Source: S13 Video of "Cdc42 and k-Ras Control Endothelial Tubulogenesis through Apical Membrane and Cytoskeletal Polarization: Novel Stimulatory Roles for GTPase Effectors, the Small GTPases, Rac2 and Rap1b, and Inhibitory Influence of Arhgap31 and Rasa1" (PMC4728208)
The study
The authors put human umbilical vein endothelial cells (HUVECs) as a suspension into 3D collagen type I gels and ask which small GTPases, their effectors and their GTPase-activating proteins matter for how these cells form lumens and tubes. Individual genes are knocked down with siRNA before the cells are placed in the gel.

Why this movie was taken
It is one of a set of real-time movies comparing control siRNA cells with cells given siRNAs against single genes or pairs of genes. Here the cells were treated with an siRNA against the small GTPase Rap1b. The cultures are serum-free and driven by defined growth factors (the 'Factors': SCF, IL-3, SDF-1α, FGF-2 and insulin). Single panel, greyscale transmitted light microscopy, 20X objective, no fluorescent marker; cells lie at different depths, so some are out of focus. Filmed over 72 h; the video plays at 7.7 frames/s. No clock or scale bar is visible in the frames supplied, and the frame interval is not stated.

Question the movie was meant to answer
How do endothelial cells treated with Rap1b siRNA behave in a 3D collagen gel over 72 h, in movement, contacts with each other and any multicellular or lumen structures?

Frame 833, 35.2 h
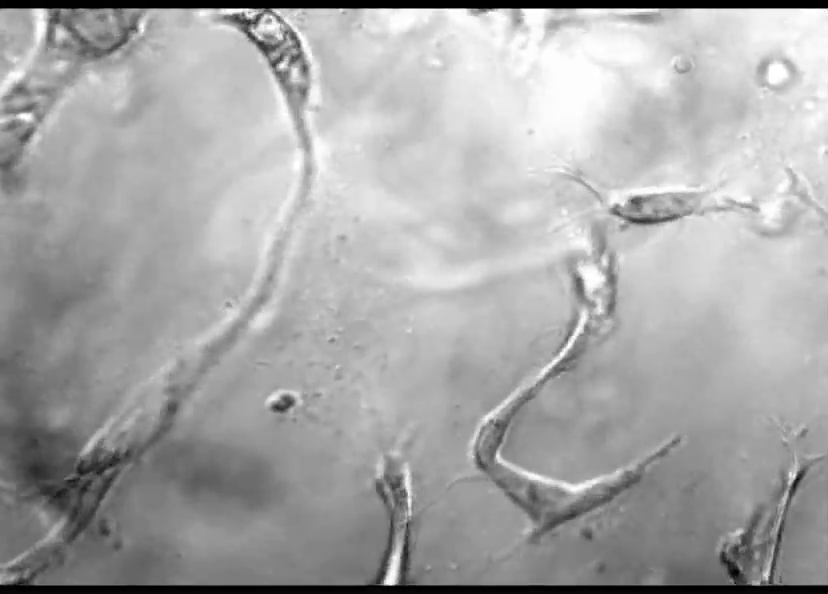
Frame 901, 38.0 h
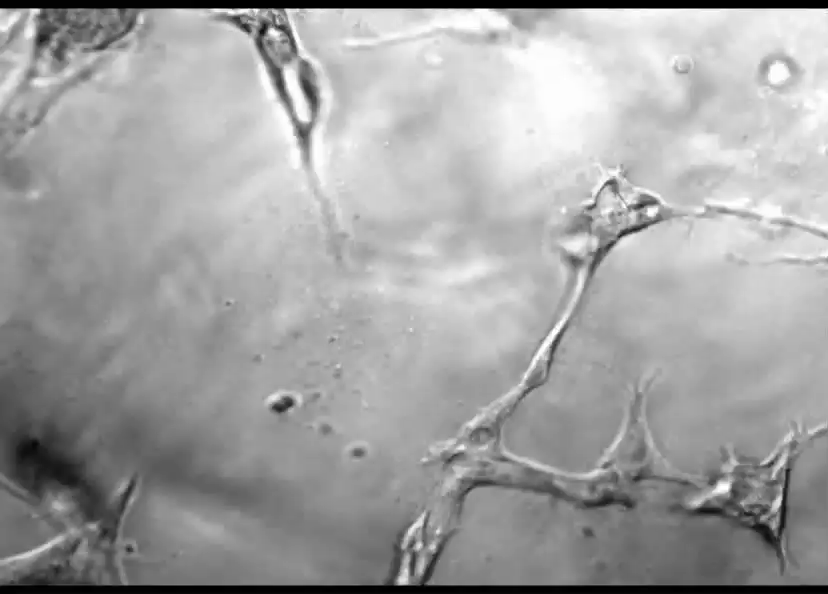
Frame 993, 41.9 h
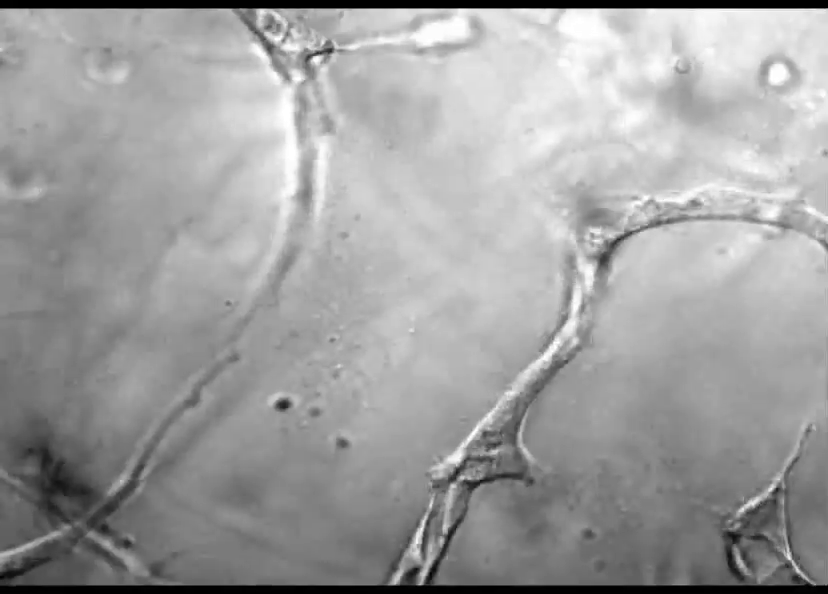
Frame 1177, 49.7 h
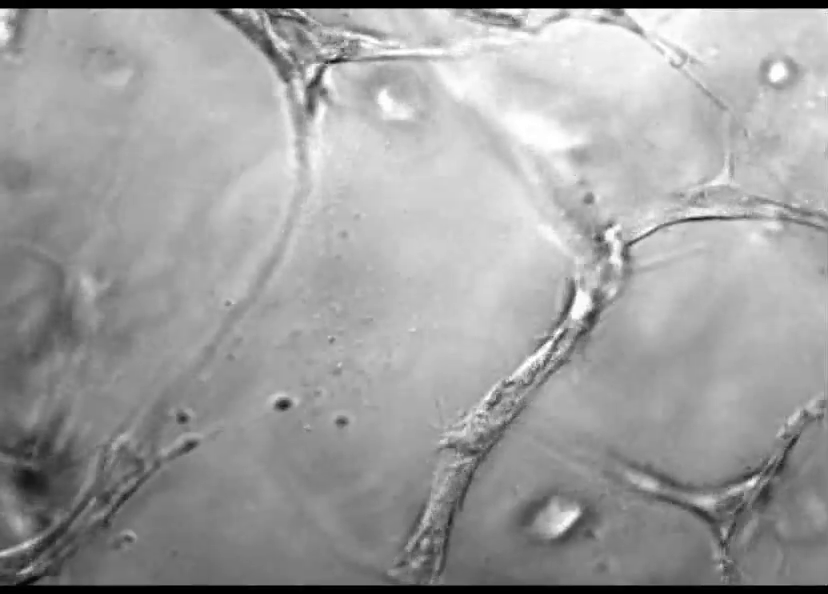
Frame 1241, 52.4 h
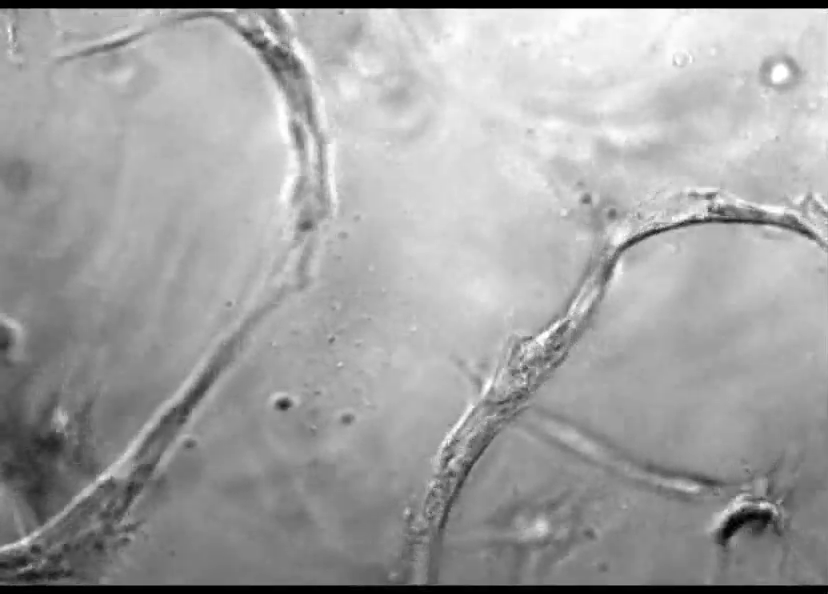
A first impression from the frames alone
One curved route is rebuilt after each break; a thin tip links first and a cell body follows. The left connection forms, parts and re-forms (tip contact about 31.7 h, break 36.6 h, reconnection about 41.9 h, recoil from 43.2 h, reconnection about 47.1 h and again near 52 h), and each time the cells follow nearly the same bowed line instead of a new one. In the first round the thin tip makes the link and a cell body travels up it only afterwards (32-33.5 h). This suggests a memory held in the gel rather than in the contact. From other work, endothelial cells clear tunnels with MT1-MMP and aligned collagen can guide them; which applies here is inference. It also means weak contacts under Rap1b siRNA could be repeatedly rescued by a durable track.

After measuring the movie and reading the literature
Broken blood-vessel-cell link regrows near its old line
In one movie of blood-vessel cells given an siRNA against Rap1b, one strand parted twice and was rebuilt both times within about a cord's width of its old bowed line, though in one of the two rebuilds the growing tips first strayed; whether the gel holds a path is untested.

What cannot be said comes first. The gel is unlabelled, no inhibitor was used, and no control re-linking was measured, so neither a path held in the gel nor any effect of Rap1b siRNA is tested. A field-wide test for re-use of vacated gel is withdrawn: on simulated cells it could not detect attraction to visited ground.

What is seen concerns one link in one movie. It forms at 31-33 h, parts near 36.6 h, rejoins at 41.9 h, parts near 43 h and rejoins at 46-47 h. So two of the three claimed breaks are secure; near 50-52 h the strand fades but does not clearly part. In the first gap the line falls to the contrast of neighbouring gel, while the same measure detects a thin strand when present. Fixed debris moves by 3 px or less in this period.

Both rebuilds return near the old line. Mean separations between episodes are 5-16 px, against a cord width of 21-31 px, and all bow to one side; but the rebuilt lower half shifts by up to 28 px. Only the first gap emptied the whole line. In the second, the upper half stayed, the upper tip first ran off to the right, and a lower process grew off-line. During regrowth, 29-50% of lower rows were within 25 px of the previous line. Thin tip first, cell body later, holds only for the first round.

The upper route also lies in the place of a cell group present at 12-16 h and gone by 20-26 h. But that footprint is wider than the route, and aligning early to late frames rests on the eye: template matching failed, and one debris lump moved about 20 px after 14.7 h. A second cord, on the right, parted across a short gap and rejoined 6-7 px from its old line with its stubs in place. This suits a corridor and simple regrowth from stubs equally.

I rate a corridor and plain geometry as equally likely, about 45% each. The paper does not appear to describe the event, but its Discussion says MT1-MMP makes tunnels that affect remodelling, and a later review says cells move and remodel in them without further MT1-MMP. Fig 1 shows only the 72 h end point for Rap1b siRNA. This is at most a live example of a known process. The deciding test is labelled collagen, with re-linking timed on old and fresh routes in control and Rap1b siRNA cells under an MT1-MMP inhibitor.

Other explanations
1) Geometry and surviving stubs: nodes that hardly move and stubs that regrow where they point. For: stubs stay in gap 2 and in the right-hand cord; lower-half lines vary. Against: gap 1 clears the line and a straight bridge (17-34 px away on average; endpoints by eye) is not taken. 45%, as likely as the corridor.
2) A thin strand persists out of focus. Only one plane was filmed. Gap 1 about 10% (both ends retract widely, line equals background); the claimed third break about 50%. This rival concerns whether a break occurred, so it is not added to the others.
3) Strain-aligned collagen instead of a tunnel: not separable here; a sub-type of the gel-held reading.
4) Deposited adhesive matrix, as in cell footprints: no evidence either way.
5) Rescue of weak contacts specific to Rap1b siRNA: no comparison measured; under 5%.
6) Drift or splice: rejected for 27-53 h; local gel movement before 27 h is not excluded.

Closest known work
Nearest opened: PMC9441561 (passages read), a review: once tunnels are formed, endothelial cells and tube networks migrate and remodel without MT1-MMP, citing Stratman 2009b. Same: movement within cleared space. Left as new: only a live example of a link parting and being rebuilt near its old line in Rap1b siRNA cells. Stratman 2009 itself was not found by search and not read; it may already show this.
PMC4728208 (source, passages read): same culture; tunnels as conduits; no such event found.
PMC8257581 (passages read): cells leave long-lived footprints that draw them back. Differs: micropatterned 1D/2D surfaces, MDCK cells among those used, not cords in 3D collagen.
PMC8484481 and PMC3655287 (not opened, abstracts only): collagen-guided regrowth in zebrafish fin; regression and regrowth in rat mesentery.

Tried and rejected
Field-wide re-entry test, 5 movies (forward v reversed: main 1.16 v 1.41 and 1.72 v 1.87): withdrawn as evidence, because simulated attraction was not detected. Early-to-late template registration: failed, so by eye only. Prior-occupancy in the lower half: uninformative. First centreline tracer followed cord edges and was replaced. Tracing after 53.5 h unreliable (spread 12-13 px). Drift or splice as cause: rejected for 27-53 h. S1 control network viewed closely for repeats: none clean.

